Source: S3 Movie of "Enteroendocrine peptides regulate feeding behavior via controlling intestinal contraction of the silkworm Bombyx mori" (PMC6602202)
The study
The authors purify peptides from the larval midgut that affect feeding, look for their receptors, and test what the peptides do to feeding and to movements of the gut.

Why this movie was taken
It is part of the description of esophagus movement in a larva that has not been cut open. Fifth-instar larvae (hybrid strain Kinshu × Showa) were fed a diet with 0.05% melamine, which makes the integument transparent. The larva is surrounded with soft sponge, held between two glass slides and filmed with a digital microscope in transmitted light. There is no fluorescent marker: the gut is seen as a shadow, and the paper says the shadowed area in the thorax roughly matches the foregut (pharynx and esophagus) and anterior midgut. Single panel. No peptide injection is mentioned for this movie. Feeding state, frame interval, playback speed and scale are not stated for the file, and no clock or scale bar is visible in the first and last frames.

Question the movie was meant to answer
Does the esophagus move in the intact larva and, if so, what kinds of movement are seen, where, in which direction and how often?

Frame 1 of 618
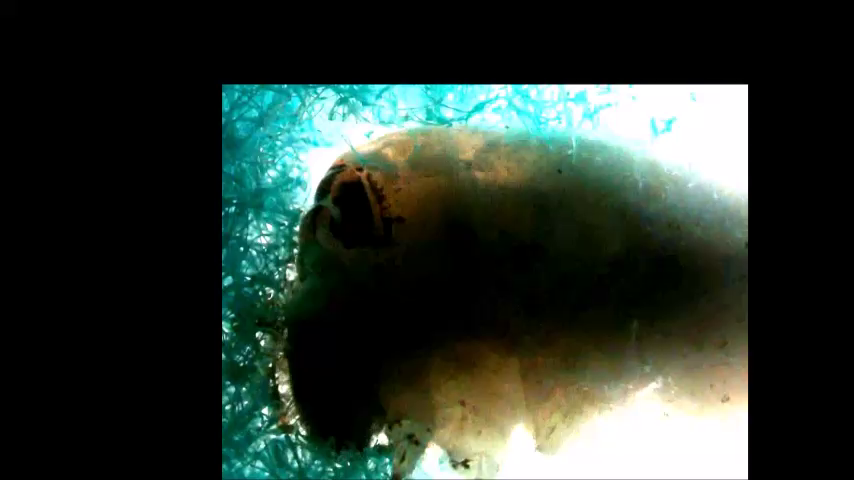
The system is the foregut of an intact fifth-instar silkworm, a muscular tube that carries swallowed food from the mouth through the pharynx and esophagus to the midgut, where digestion and absorption occur. In insects generally, circular muscle narrows this tube, longitudinal muscle shortens it, and dilator muscles open the pharynx; in locusts the frontal ganglion and other stomatogastric ganglia drive the rhythm [PMC3429060], and peptides can adjust it. In another caterpillar, Manduca, the foregut already meets the midgut in the mesothorax, at a valve that impedes backflow [PMC10291339]. This untreated preparation asks what the gut does on its own: whether waves run toward the midgut or back toward the head, and how often.

The larva lies on its side with its head tucked down, thoracic legs just behind it and a pigmented patch, probably the thoracic eye-spot marking, on its back. Melamine feeding has left the integument clear enough for light to pass through the dorsal and ventral margins, while the gut blocks it as a broad shadow along the thorax. The shadow combines foregut, anterior midgut and any food inside, so the esophageal wall cannot be separated from its contents and the rear part may be midgut. A small clear patch between gut and back, behind the marking, could be a shallow narrowing; one view cannot tell.

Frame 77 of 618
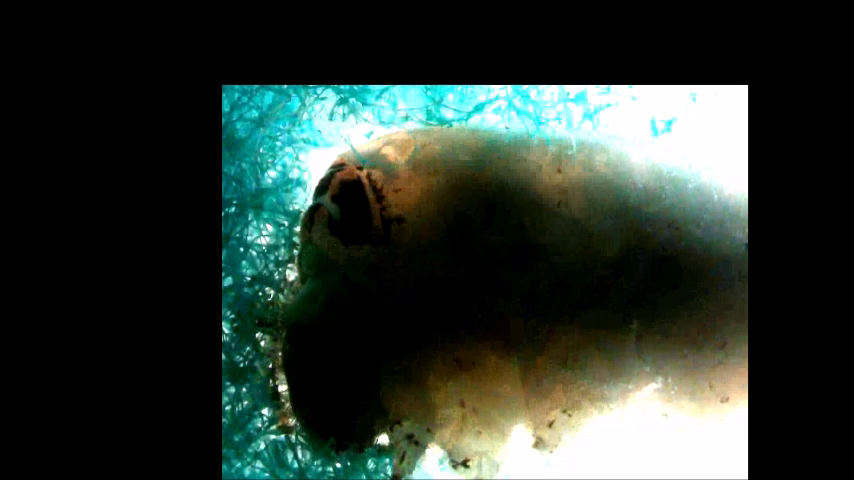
The foregut of the intact larva is sending narrowings toward the head. A clear window opens where the gut draws away from the back, slides forward until it reaches the thoracic marking, and is followed by another from behind. The patch present at the start reaches the marking by about frame 25. A second window forms farther back by frame 33, moves steadily forward and reaches the marking near frame 60, just as a third, brighter one opens behind it. The gut bulges up between successive windows, while the marking and back outline stay nearly fixed, so whole-body movement is an unlikely cause.

Rings of circular-muscle contraction travelling headward, probably driven by stomatogastric nerves, would produce this order, although longitudinal shortening or sliding food could contribute. Such waves run opposite to swallowing, so they may mix or hold back contents; transport itself is not visible. Successive waves cross mid-back about 38 frames apart.

The hind thoracic leg pulls in near frame 27 and extends again near frame 53, and the clear band above it brightens and dims with it. That ventral change therefore probably belongs to the leg and body wall rather than the gut.

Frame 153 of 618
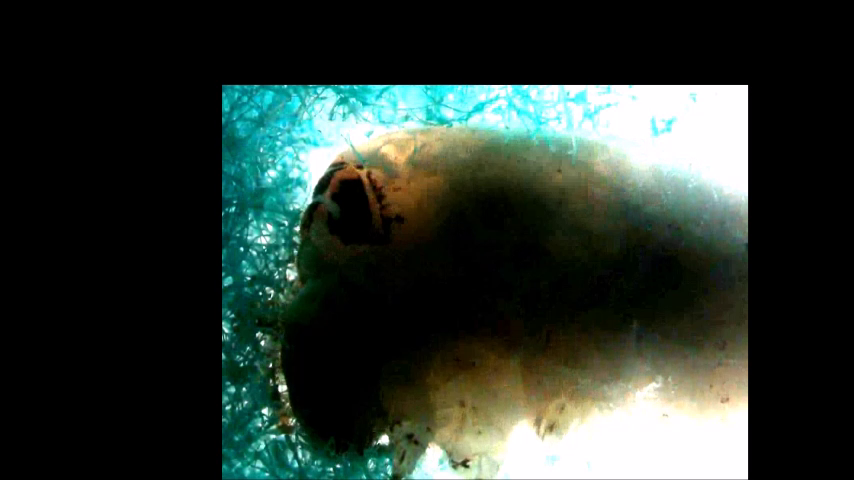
The foregut goes on contracting rhythmically, and its narrowings still travel toward the head. The window left at mid-back fades, and by about frame 90 a clear patch appears nearer the marking and reaches it near frame 101; this is probably the same wave after a faint passage. A strong narrowing then opens at mid-back near frame 109, deepens and slides forward to the marking by about frame 139. A further one has already opened behind it near frame 127, edges forward and dims by the end, with the gut raised in front of it.

About two waves therefore pass in this interval, again some 38 frames apart at mid-back. Because a new window opens behind an old one before the old one has gone, sparse views would make the pattern seem to jump backward, as in swallowing; watched closely, each strong window moves forward. The faint passages are less certain, since little contrast remains to follow there.

The marking and back outline hold still, so the motion is internal. The hind thoracic leg begins to pull in at the end, a separate body-wall movement. Whether food is transported cannot be seen.

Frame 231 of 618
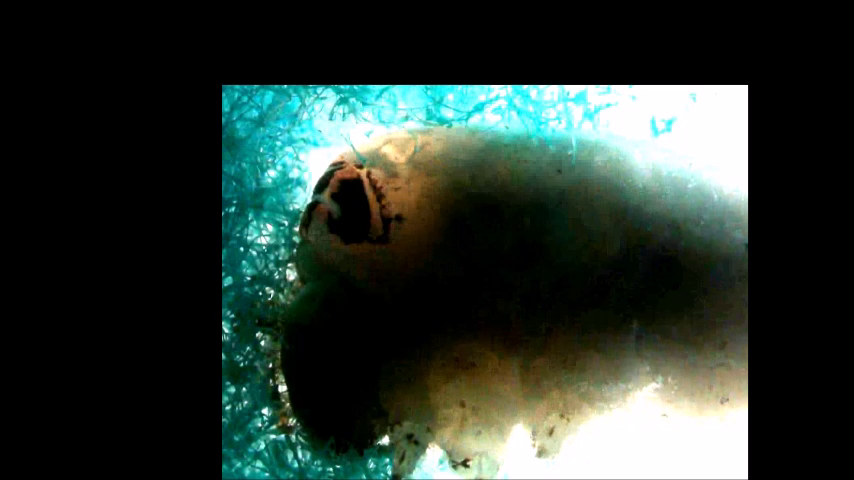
The foregut keeps sending waves toward the head, and the region just behind the thoracic marking narrows and refills about twice. A clear patch first appears between mid-back and the marking near frame 163 and reaches the marking by about frame 177, probably the earlier posterior wave re-emerging after a faint passage. The next narrowing is seen from farther back: faint behind mid-back near frame 171, brightest at mid-back around frame 195, and at the marking by about frame 207. As it arrives, another opens behind mid-back, moves slightly forward with a bulge ahead of it, and fades, leaving the gut close to the back again.

Faint starts, a peak at mid-back and arrival at the marking fit rings of circular muscle recruited progressively headward, with clear haemolymph probably filling the space they leave. Each new opening farther back is a new wave, not a backward step of the old one. The spacing at mid-back stays near 38 frames, steady enough to suggest one pacemaker.

The hind thoracic leg stays curled early and extends near frame 183, and the ventral clear band follows the leg rather than the gut's cycle. The back outline barely moves, which again points to internal gut muscle dorsally.

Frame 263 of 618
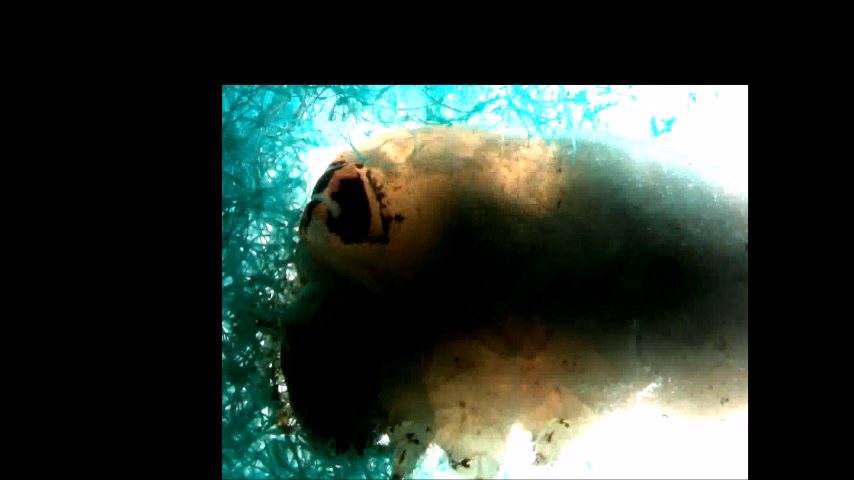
The foregut sends two more constrictions toward the head, one behind the other. The gut first draws away from the back behind the thoracic marking, and that opening shifts forward and fades as it reaches the marking near frame 251. A second narrowing then appears farther back and steps forward, growing stronger, while the gut bulge between the two also moves steadily headward. The apparent backward jump is a new wave arriving behind the old one.

As the second narrowing deepens, the ventral edge of the gut also withdraws beneath it, above the hind legs, and this time the leg hardly moves. Squeezing from both sides favours a ring of circular-muscle contraction over simple lifting of the tube, though longitudinal shortening could contribute. The marking and back outline stay fixed. Such reverse peristalsis could push contents forward or mix them, but actual transport remains unseen, and midgut-directed waves may occur at other times.

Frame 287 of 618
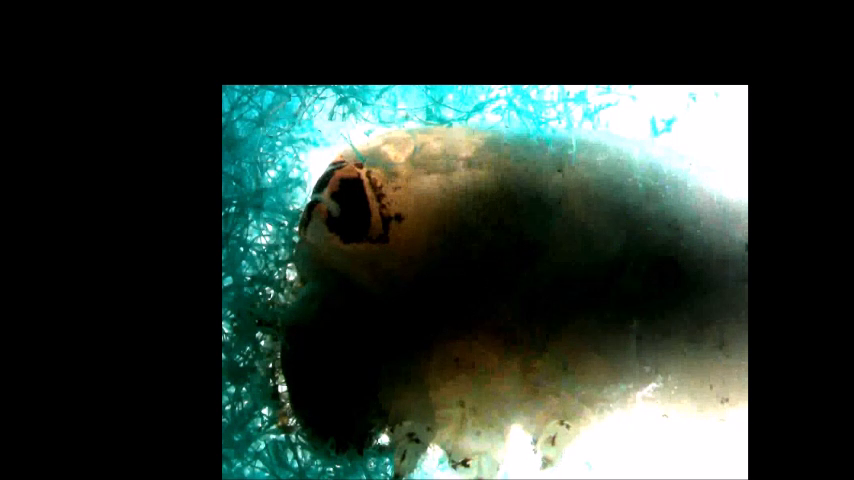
The narrowed stretch of foregut now relaxes and refills, while a weaker narrowing carries on toward the head, which supports the headward reading of the last note. The wide dorsal opening holds briefly and then closes quickly. As it closes, a fainter clear area remains just in front of it. By the end the gut has also drawn back from the region just behind the thoracic marking, and a bulge has risen toward the back where the opening had been.

The ventral edge loses much of its clear gap as the dorsal side fills, so both sides relax roughly together, as expected if a ring of circular muscle lets go. Contents or fluid pushed in from neighbouring gut probably re-expand the tube, though elastic recoil could help. The fainter anterior opening may mean that the wave weakens as it travels, or that this part of the gut narrows less. The marking, back outline and legs barely move, so the change is internal.

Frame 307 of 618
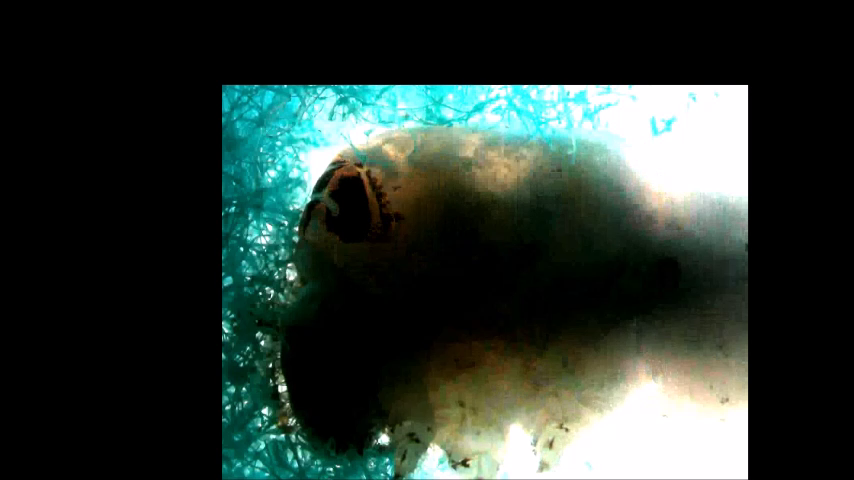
The foregut now shows two narrowed regions at once, separated by a filled bulge, so it is probably carrying a train of contractions rather than completing one wave before starting the next. The gut first withdraws further from the region just behind the thoracic marking. A window then opens at mid-back while the gut also pulls sharply inward farther back, on both its dorsal and ventral sides. Both openings then edge toward the head, the mid-back one brightening, as the gut refills the space behind the marking.

Narrowing from two sides again favours a ring of circular muscle. The renewed headward shift, with refilling ahead of it, fits reverse peristalsis, perhaps pushing contents or fluid forward, though no particle can be followed. The brightening mid-back window weakens my idea that waves simply fade as they travel. The marking and legs hold still, but glare hides the back outline at the posterior narrowing, so slight body-wall movement there cannot be excluded.

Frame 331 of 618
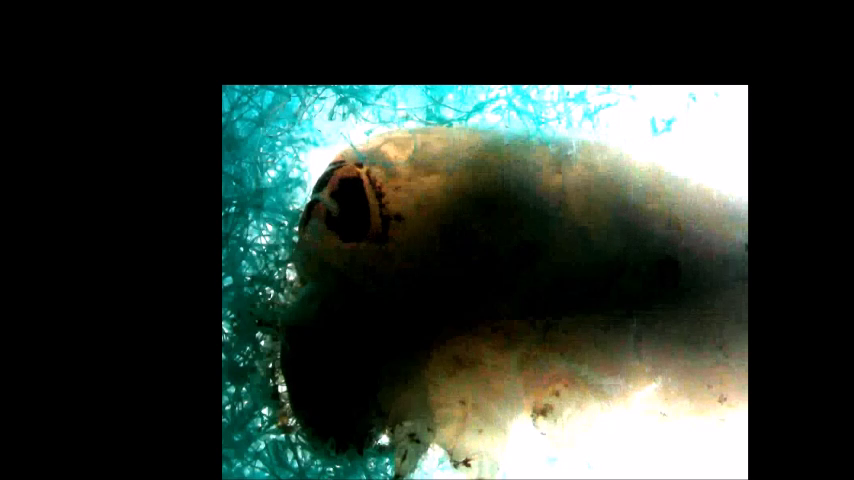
The train of contractions advances toward the head: the front narrowing reaches the region just behind the thoracic marking, and the filled bulge moves into the space it leaves. The mid-back window first brightens while edging forward, then fades. The gut next withdraws behind the marking as the bulge takes over mid-back. Behind the bulge, a second, weaker clear area also steps forward, so narrowing, bulge and narrowing keep their order, as expected of reverse peristalsis in circular muscle rather than a tube squeezing in place.

The deep posterior narrowing eases gradually on the dorsal side while its front edge spreads headward into that second clear area, so the second wave probably grows out of the posterior squeeze. The ventral side eases less and stays fairly clear. Contents or fluid may be carried in the bulge, but a moving shape alone does not prove transport.

As the glare recedes, the back outline reappears as a smooth slope, so the posterior indentation was probably light passing a thinned gut rather than body-wall bending. The hind thoracic leg pulls in late and the ventral band above it brightens with it, as in earlier leg movements, so that part of the ventral change need not be gut.

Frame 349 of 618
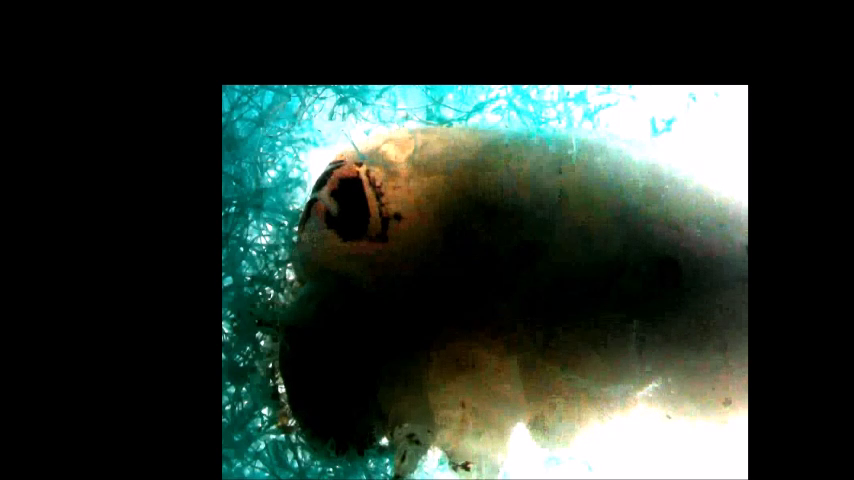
The posterior foregut or anterior midgut relaxes and refills on its dorsal side, while the weaker second narrowing becomes faint before reaching the thoracic marking. Its clear area edges toward the head at mid-back, shrinks to a small patch, then merges into an even, dim shadow. Behind it, the gut shadow spreads toward the back. Ring muscle there is probably letting go, with fluid or food re-expanding the tube; a rise in opaque contents could look similar.

The gut stays drawn back just behind the marking, so the anterior part remains narrowed while the posterior part fills, again a headward sequence. The second wave's fading does not show that it has died: earlier waves also became faint at this stretch, near frames 83 and 155, before a clear patch appeared nearer the marking.

The ventral clear band above the hind legs dims late, as the curled hind thoracic leg swings out. It has brightened each time this leg pulled in and dimmed each time it extended, so this dimming cannot be taken as relaxation of gut muscle.

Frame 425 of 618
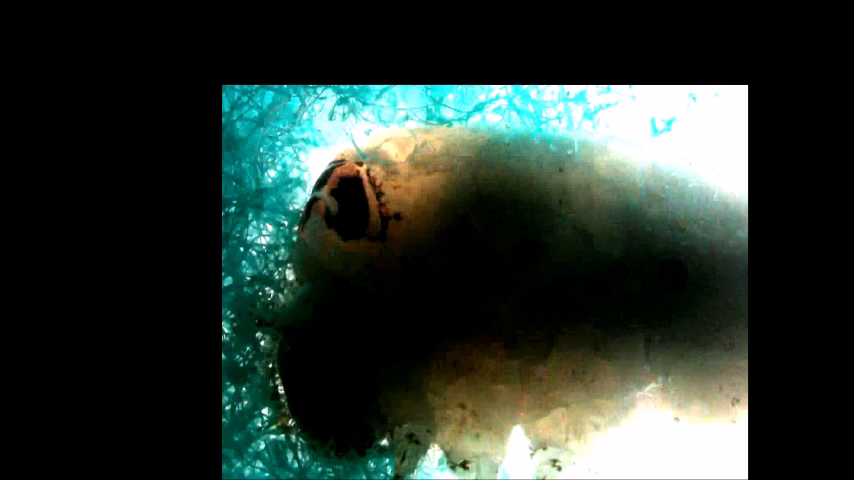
The foregut resumes strong contractions after the brief refilling, and they again travel toward the head. The faint wave at mid-back reappears as a narrowing between mid-back and the thoracic marking, and reaches the marking by about frame 375, so it had not died. Meanwhile a new opening forms farther back, moves forward to mid-back at its brightest near frame 390, then narrows the gut beside the marking by about frame 420, where the gut withdraws strongly. Another posterior narrowing follows near frame 405, with a bulge ahead of it, and by the end the gut has largely refilled there.

Successive waves again cross mid-back about 40 frames apart, close to the earlier spacing; without a frame rate this cannot become a true frequency. One wave takes roughly 50 frames from behind mid-back to the marking, longer than the spacing, which is why two are usually present at once. The window is brightest at mid-back and less sharp near the marking, perhaps because the tube is narrower there or muscle drive falls, yet the wave still arrives.

The hind thoracic leg extends early and stays out while the gut keeps cycling, evidence that the two movements are independent. The ventral gut edge clears only slightly beneath the windows, so full ring closure is less clear this time.

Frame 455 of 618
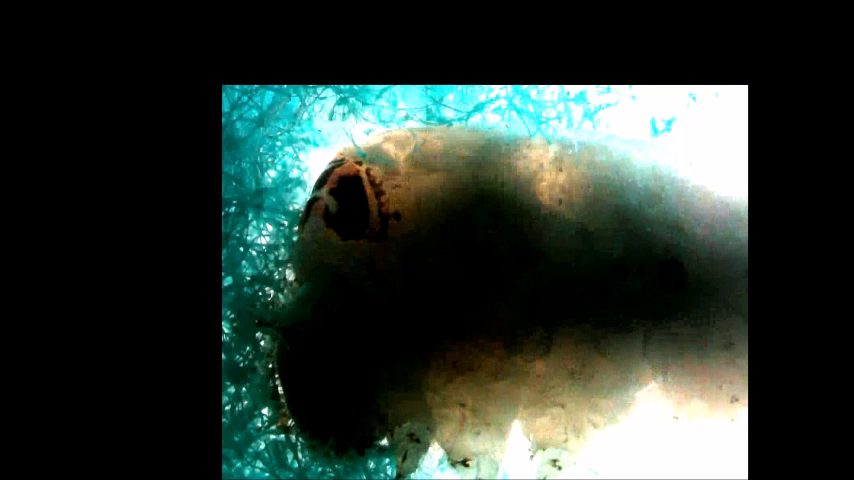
The foregut carries another contraction toward the head and starts the next before the first has ended. The bulge beside the withdrawn stretch behind the thoracic marking first spreads forward, so the gut there relaxes and refills. A narrowing then emerges behind that filled part and works forward until the gut has again drawn away from the back beside the marking. Meanwhile a stronger narrowing forms farther back, edges forward and deepens, while the gut between them rises as a sharper bulge. The gut also begins to thin still farther back, probably near the anterior midgut.

This order of narrowing, bulge and narrowing again fits reverse peristalsis in circular muscle, with fluid or food probably squeezed into the bulge. The anterior gut passes from withdrawn, through refilled, to withdrawn again in about 30 frames, but waves still cross mid-back some 38 frames apart, so the rhythm holds while arrival at the front varies. The ventral edge changes less than the dorsal, so full ring closure is unproven; the marking stays still, keeping the movement internal.

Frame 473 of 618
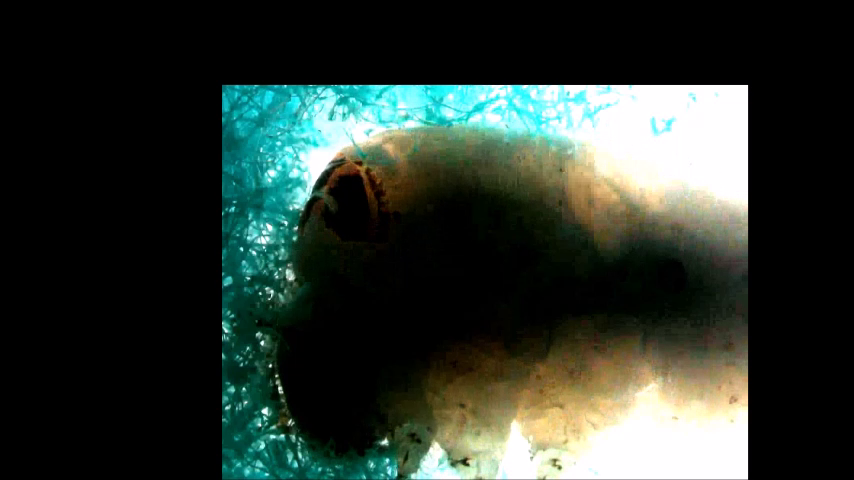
The foregut starts a strong new contraction at its posterior end while the gut ahead of it relaxes and fills. The mid-back narrowing edges slightly toward the head, then becomes faint before reaching the thoracic marking. Meanwhile the gut thins farther back, near the anterior midgut, and that narrowing steps forward and deepens sharply at the end. The gut between the posterior narrowing and the marking becomes one broad bulge, spreading up to the marking's rear edge.

The ventral edge also withdraws above the hind legs as the dorsal cleft deepens, while the legs stay still, so ring-muscle closure, doubtful in the last two notes, is better supported for this posterior contraction. The order again fits reverse peristalsis, with fluid or food probably squeezed forward into the relaxed anterior gut, although shortening of the tube could add to the bulge and transport cannot be followed. The mid-back wave may have died or may be passing faintly under the bulge, as earlier waves did before reaching the marking.

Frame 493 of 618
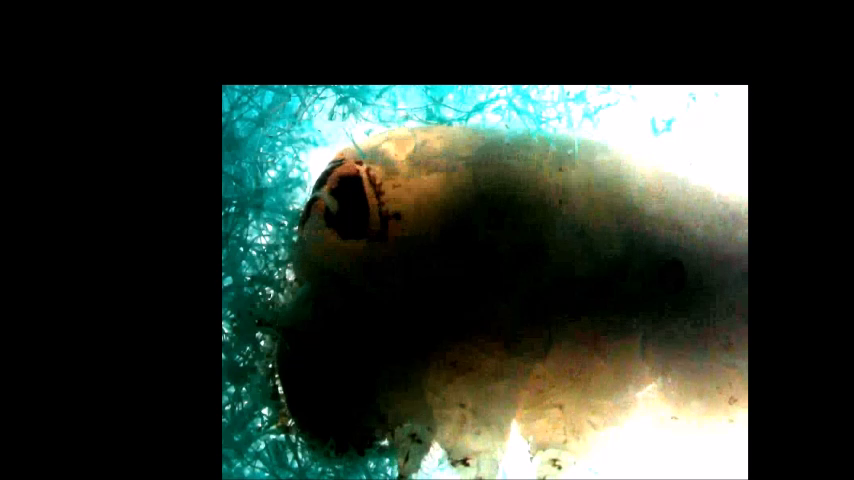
The foregut now contracts behind the thoracic marking while the posterior part, deeply narrowed before, relaxes. The posterior cleft first holds and its front edge creeps toward the head. Meanwhile a clear patch emerges a little behind the marking and slides up to it, squeezing the broad bulge into a narrower mid-back hump. The cleft then fills near the end, with the ventral gap above the hind legs dimming too. Ring muscle there is probably letting go.

The posterior wave is not seen crossing the hump, so it cannot be the direct source of the anterior contraction. The earlier mid-back wave is the better candidate: the patch moves headward, and it appears when a wave last seen at mid-back near frame 467 would be due at the speed of its predecessors. That wave therefore probably passed faintly rather than died, although a locally started contraction cannot be excluded. Because the posterior gut refills as the front squeezes, some fluid or food could even move backward, so net headward transport remains unproven. The marking and legs stay nearly still.

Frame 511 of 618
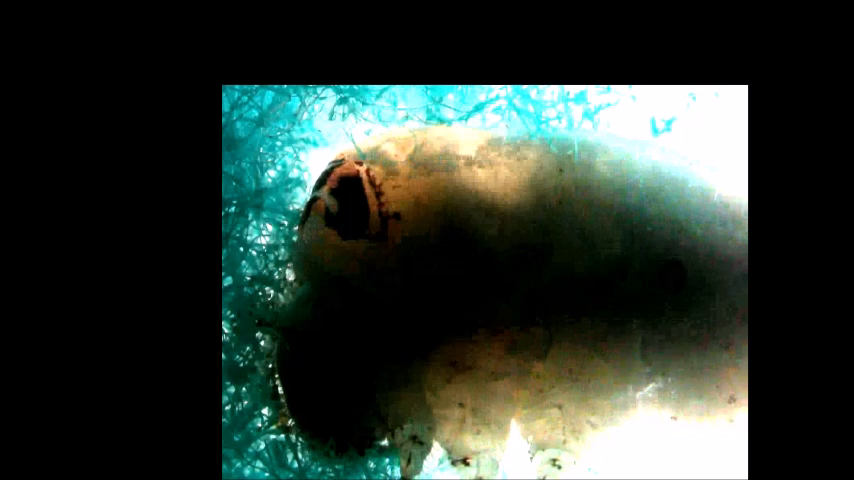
The foregut now contracts at mid-back, where it was bulging, while the posterior gut keeps refilling. The remains of the posterior cleft dim first as the gut spreads toward the back. The hump then gives way to a broad clear window, which brightens and extends toward the head. The change looks abrupt partly because the picture renews only about every six frames, but the window persists, so the contraction is real.

Relaxation behind and narrowing ahead fit the posterior wave reaching mid-back, about 36 frames after the wave before it. Backward spread of the anterior contraction is less likely: when the window first opens, a strip of filled gut still separates it from the withdrawn stretch behind the marking, and the two join only as the window moves forward. The passage across the hump itself remains faint.

The posterior ventral band dims as the dorsal side fills, again suggesting ring-muscle relaxation there. Fluid or food squeezed from the hump probably helps refill this relaxed stretch, which would mean some backward flow even under a headward wave. The marking and legs barely move, keeping the action internal.

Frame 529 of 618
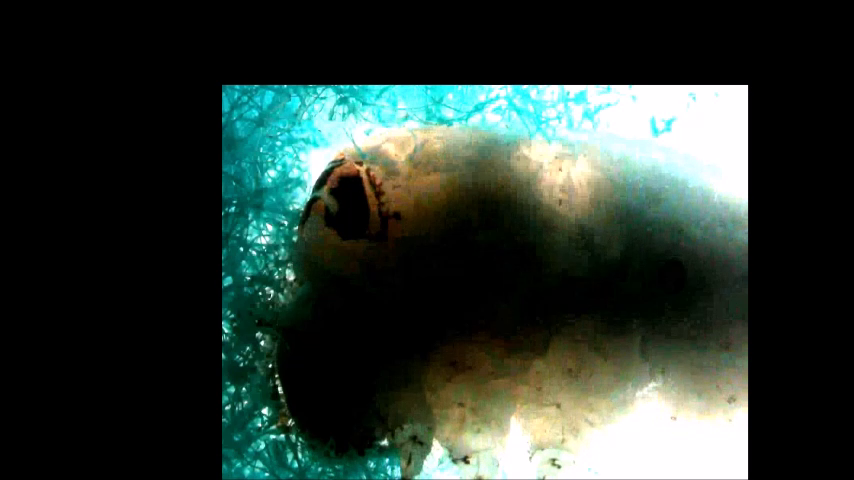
The foregut starts another contraction behind mid-back while the narrowed mid-back stretch relaxes and refills, so the train of waves continues. The mid-back window fades as its remnant moves toward the thoracic marking, and a faint clear area appears farther back. That area then brightens and widens toward the head, while the gut between the two rises into a bulge that crowds the withdrawn stretch behind the marking. The jump looks sharp because the picture renews only about every six frames, but the faint start shows that the narrowing is real.

The old window's forward drift is a direct sign of a headward wave. The ventral edge also draws in slightly beneath the new narrowing, so ring-muscle closure is plausible, though weaker evidence than the dorsal change. Fluid or food is probably squeezed forward into the relaxed bulge, where the last interval suggested some backward flow; contents may therefore slosh both ways, with net transport still unseen. The marking and legs stay nearly still.

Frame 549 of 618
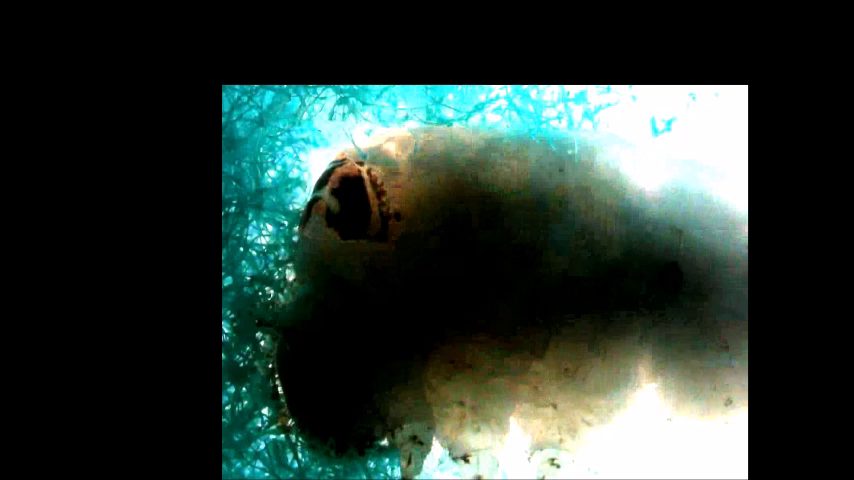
The foregut repeats the changeover seen near frame 473: the mid-back narrowing relaxes while a stronger contraction starts farther back, probably near the anterior midgut. The mid-back opening holds, edges only slightly toward the head, then fades as the gut refills beneath it. As it fades, the posterior gut thins and deepens into a cleft almost in place. The gut ahead becomes one broad bulge, spreading into much of the withdrawn stretch behind the thoracic marking.

The ventral side also clears behind the hind legs as the cleft forms, which supports ring-muscle closure, although glare hides the back outline. Fluid or food displaced from the cleft probably helps fill the relaxed front.

Renewal behind a fading wave fits a headward train, but this new contraction has not yet travelled. The two strong posterior clefts are about 76 frames apart, so perhaps not every wave starts this far back. Small skin spots stay fixed, confirming internal movement.

